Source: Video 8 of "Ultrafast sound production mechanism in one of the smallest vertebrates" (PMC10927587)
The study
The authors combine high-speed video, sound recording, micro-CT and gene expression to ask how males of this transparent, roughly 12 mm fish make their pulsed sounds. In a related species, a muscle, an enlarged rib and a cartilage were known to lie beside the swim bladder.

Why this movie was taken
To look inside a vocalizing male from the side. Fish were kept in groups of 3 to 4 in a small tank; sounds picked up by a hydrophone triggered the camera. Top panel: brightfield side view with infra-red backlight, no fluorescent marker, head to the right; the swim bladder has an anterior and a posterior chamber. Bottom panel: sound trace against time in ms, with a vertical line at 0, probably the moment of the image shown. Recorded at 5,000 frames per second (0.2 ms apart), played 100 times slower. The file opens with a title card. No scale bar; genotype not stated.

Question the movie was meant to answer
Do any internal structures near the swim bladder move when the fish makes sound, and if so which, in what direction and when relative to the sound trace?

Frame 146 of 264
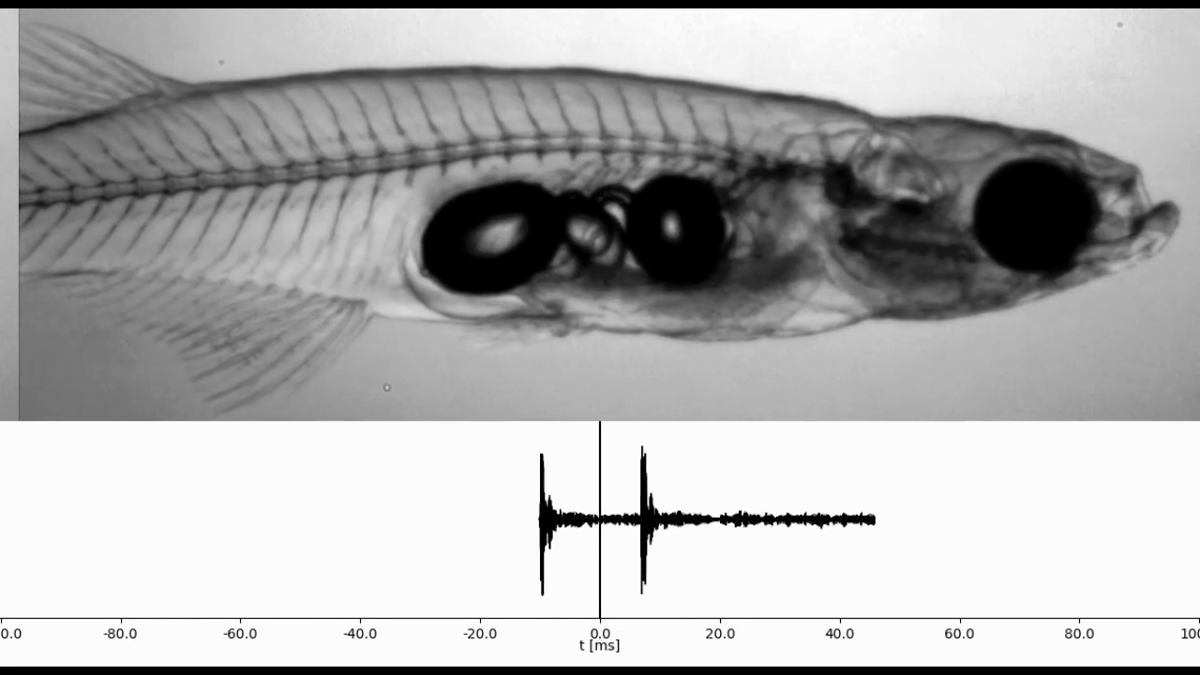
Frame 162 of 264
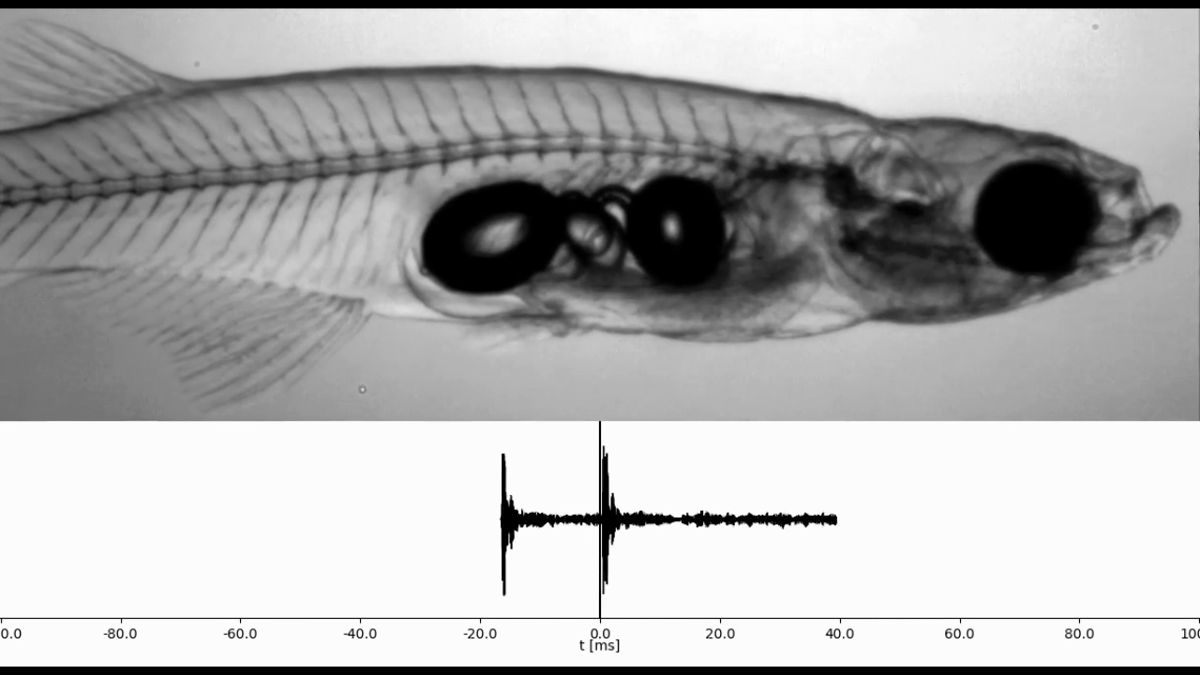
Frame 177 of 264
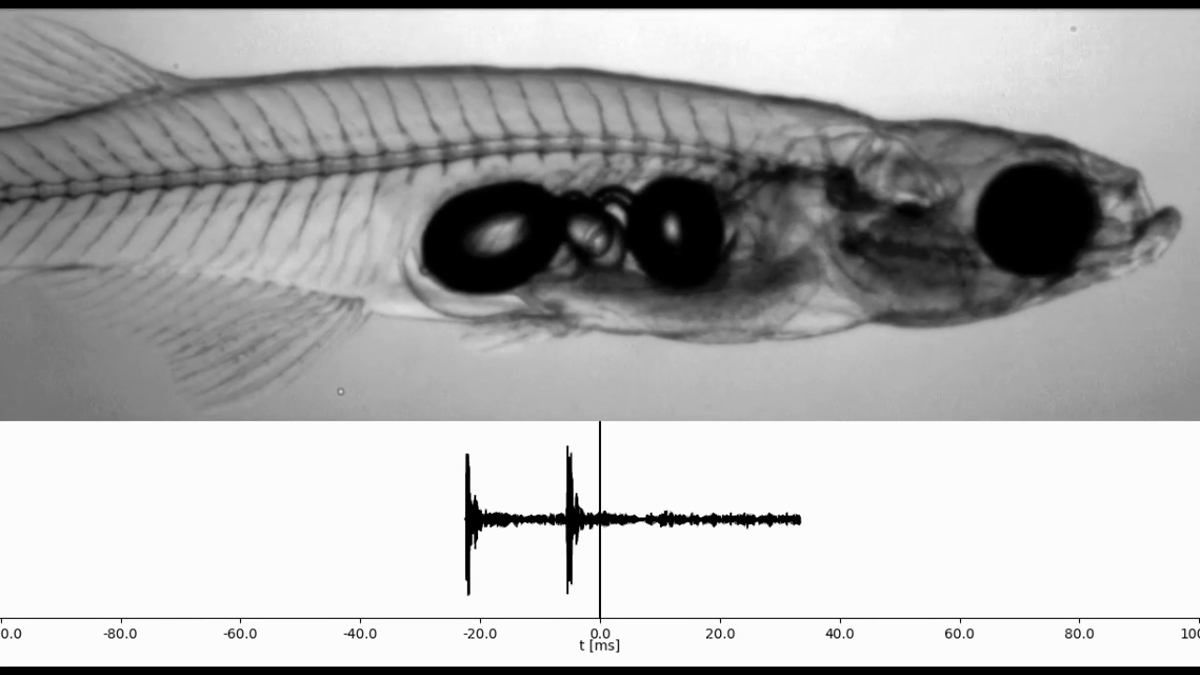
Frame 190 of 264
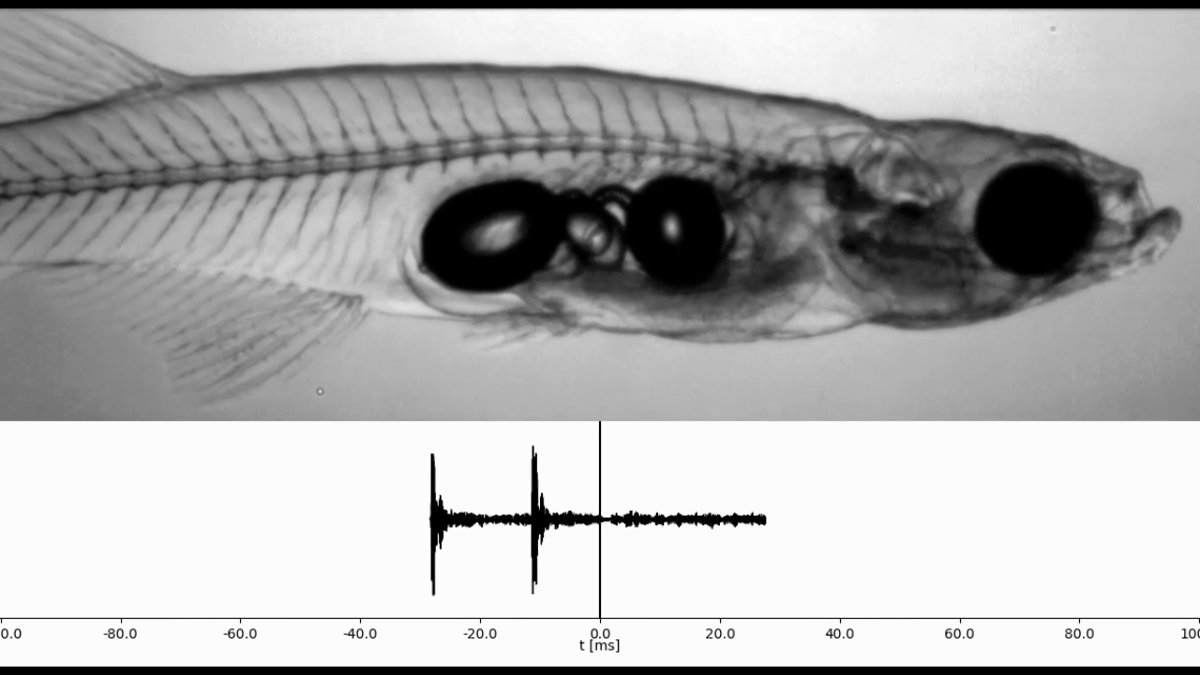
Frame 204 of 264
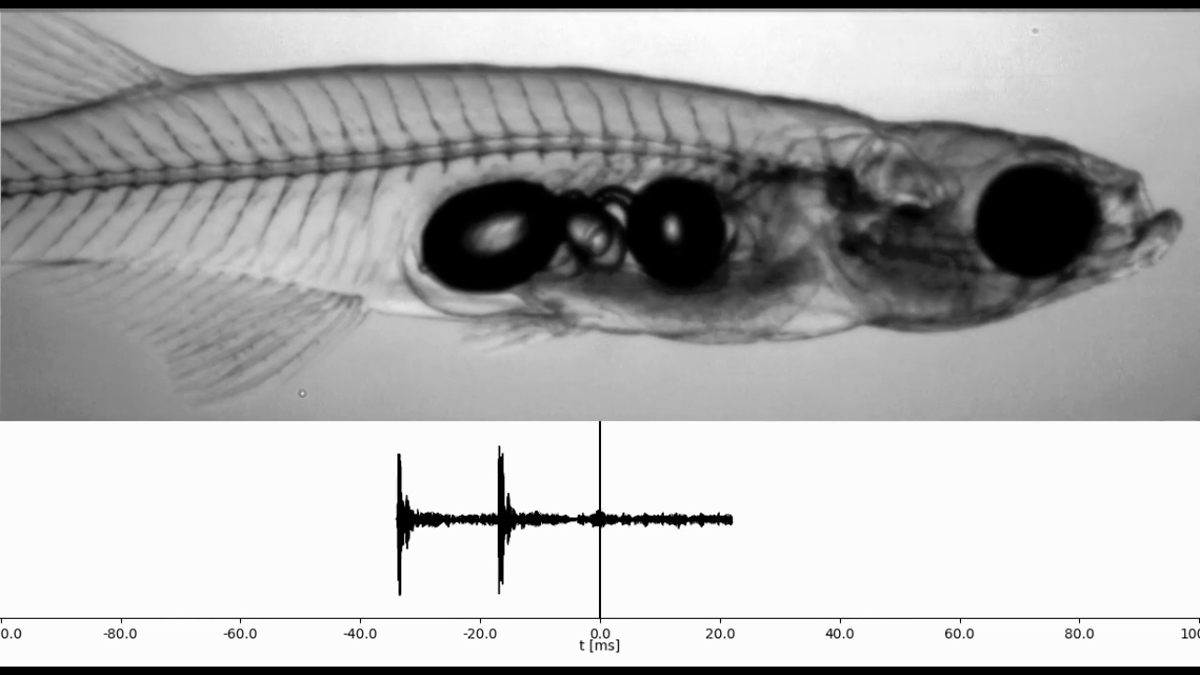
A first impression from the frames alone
A part in front of the bladder is driven tailward at the pulse and the anterior chamber shortens. Seen: within about half a millisecond of the second pulse's onset, dark tissue at the upper front of the anterior chamber shifts tailward in one step and covers the bright gap. The chamber shortens by about 3% from front to back and returns by frame 178. Rest frames 178-264 show no repeat although the fish keeps gliding and tilting. Known: males of this species have a drumming cartilage just in front of this chamber (PMC8460714). Inference: the moving part is probably that cartilage pressed into the gas chamber, but its outline is not resolved.

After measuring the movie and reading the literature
Dark structure strikes the swim bladder at each pulse
When this tiny fish makes a sound pulse, a dark structure just in front of its swim bladder snaps backward, dents the front gas chamber by 1 to 3 percent of its length, stays there for roughly 4 to 6 milliseconds and then snaps back.

Males of this fish click with structures packed against the front of the swim bladder. The first reader saw dark tissue there jump tailward at the second pulse, and the chamber shorten by about 3%.

The jump is real, in one fish and two pulses. The strike is visible at the one pulse whose onset is not under the title; the return is visible after both. I locked each frame to the backbone, ear region and dorsal trunk. The chamber's front face changes abruptly only at frames 134, 165 and 178; control patches on back, gut and ear peak instead at regular whole-image jumps. At frame 165 the front margin moves tailward by 2.8 px at mid-height and the rear margin forward by under half a pixel. Chamber length falls by 3.1% there and by 1.4-1.9 px just above. In silent, tilting frames the same measure stays within 0.53 px.

Three refinements. The clip opens with the chamber already displaced by pulse 1, ending in one step at frame 134. The displacement is a plateau lasting roughly 4-6 ms. The dark bar covers only the upper part of the bright gap; the lower part widens as the bladder wall recedes.

Seen from below, a held compression accompanies 16 of 16 pulses in Movie S5, alternating sides, and all 9 counted in S6. These views show the chamber, not the dark structure. My test in S7 picked out only one of five pulses, and in S2 and S3 it failed. As displayed in S8, the step follows sound onset by 0.4-0.75 ms, so the file cannot show the strike coming first.

The best reading is that the drumming cartilage is pressed into the chamber and then withdrawn. Only the motion is seen. The identity rests on position, compared with the micro-CT in Fig. 3, and on direction: the rib is reported to move headward before the pulse. The catch-and-release cause is untested here.

None of this is new. The movie's title says it, the text names the cartilage and describes strike and return, and Fig. 2G plots both from this very movie. Earlier anatomy had guessed a drumstick. What I add is a percent shortening and a hold time for one clip. The apparent difference in hold between its two pulses is weak: holds in S5 and S6 are nearly constant. A possible twofold slip in the scale bar of Fig. 2G is an inference.

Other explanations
1. Body tilt or gliding: length changes in silent frames stay within 0.53 px against 3.1 px. About 1%.
2. Codec or registration artefact: the steps miss the regular whole-image jumps and are absent in dorsal, gut and otic boxes. About 1%.
3. The dark bar is rib 5 or drumming muscle, with the cartilage unseen: the paper reports rostral rib motion before the pulse and caudal motion after it, opposite to this sequence, but overlap prevents exclusion. About 7%.
4. Acoustic ringing of the bladder: displacement is a plateau of several ms, well past the loud part of the pulse. About 1%.

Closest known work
PMC10927587 (opened; source): same movie, structure, direction, timing, return and identification. Left over as extra: percent shortening in side view (1.4-3.1%) and the hold length in this one clip; neither is a new finding.
PMC8460714 (opened): conical drumming cartilage beside rib 5 and the anterior chamber in males, 'probably works like a drumstick on the anterior swimbladder chamber'; anatomy, no motion.
PMC3251524 (not opened, abstract only): muscles stretch the bladder and sound comes on recoil in other fishes; related release principle, different parts.

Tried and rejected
Step in silent frames 179-264: none.
Click in the drawn sound trace at return: none above background; the rendered trace is too coarse to exclude the quiet after-pulse the paper reports.
S7 box-change test: box z at the five pulses 1.1, 1.0, 0.9, 3.5, -0.1; a huge frame 233 (z 32) is probably an image jump; peaks at 156, 172, 193 and 209 are not a clean match to pulses. A failed test, not evidence of absence, since I have no positive control in that movie.
S2/S3: trace detection failed and no box outlier was found (maximum z about 2); uninformative.
Margins at y=190-215 unreliable: dark bar merges with the chamber. Slow ventral margin shift is drift. Optical flow inside the black chamber ignored. Automatic pulse finding in S5 also gave a 17th item, in only 3 frames and without a compression, probably not a pulse.

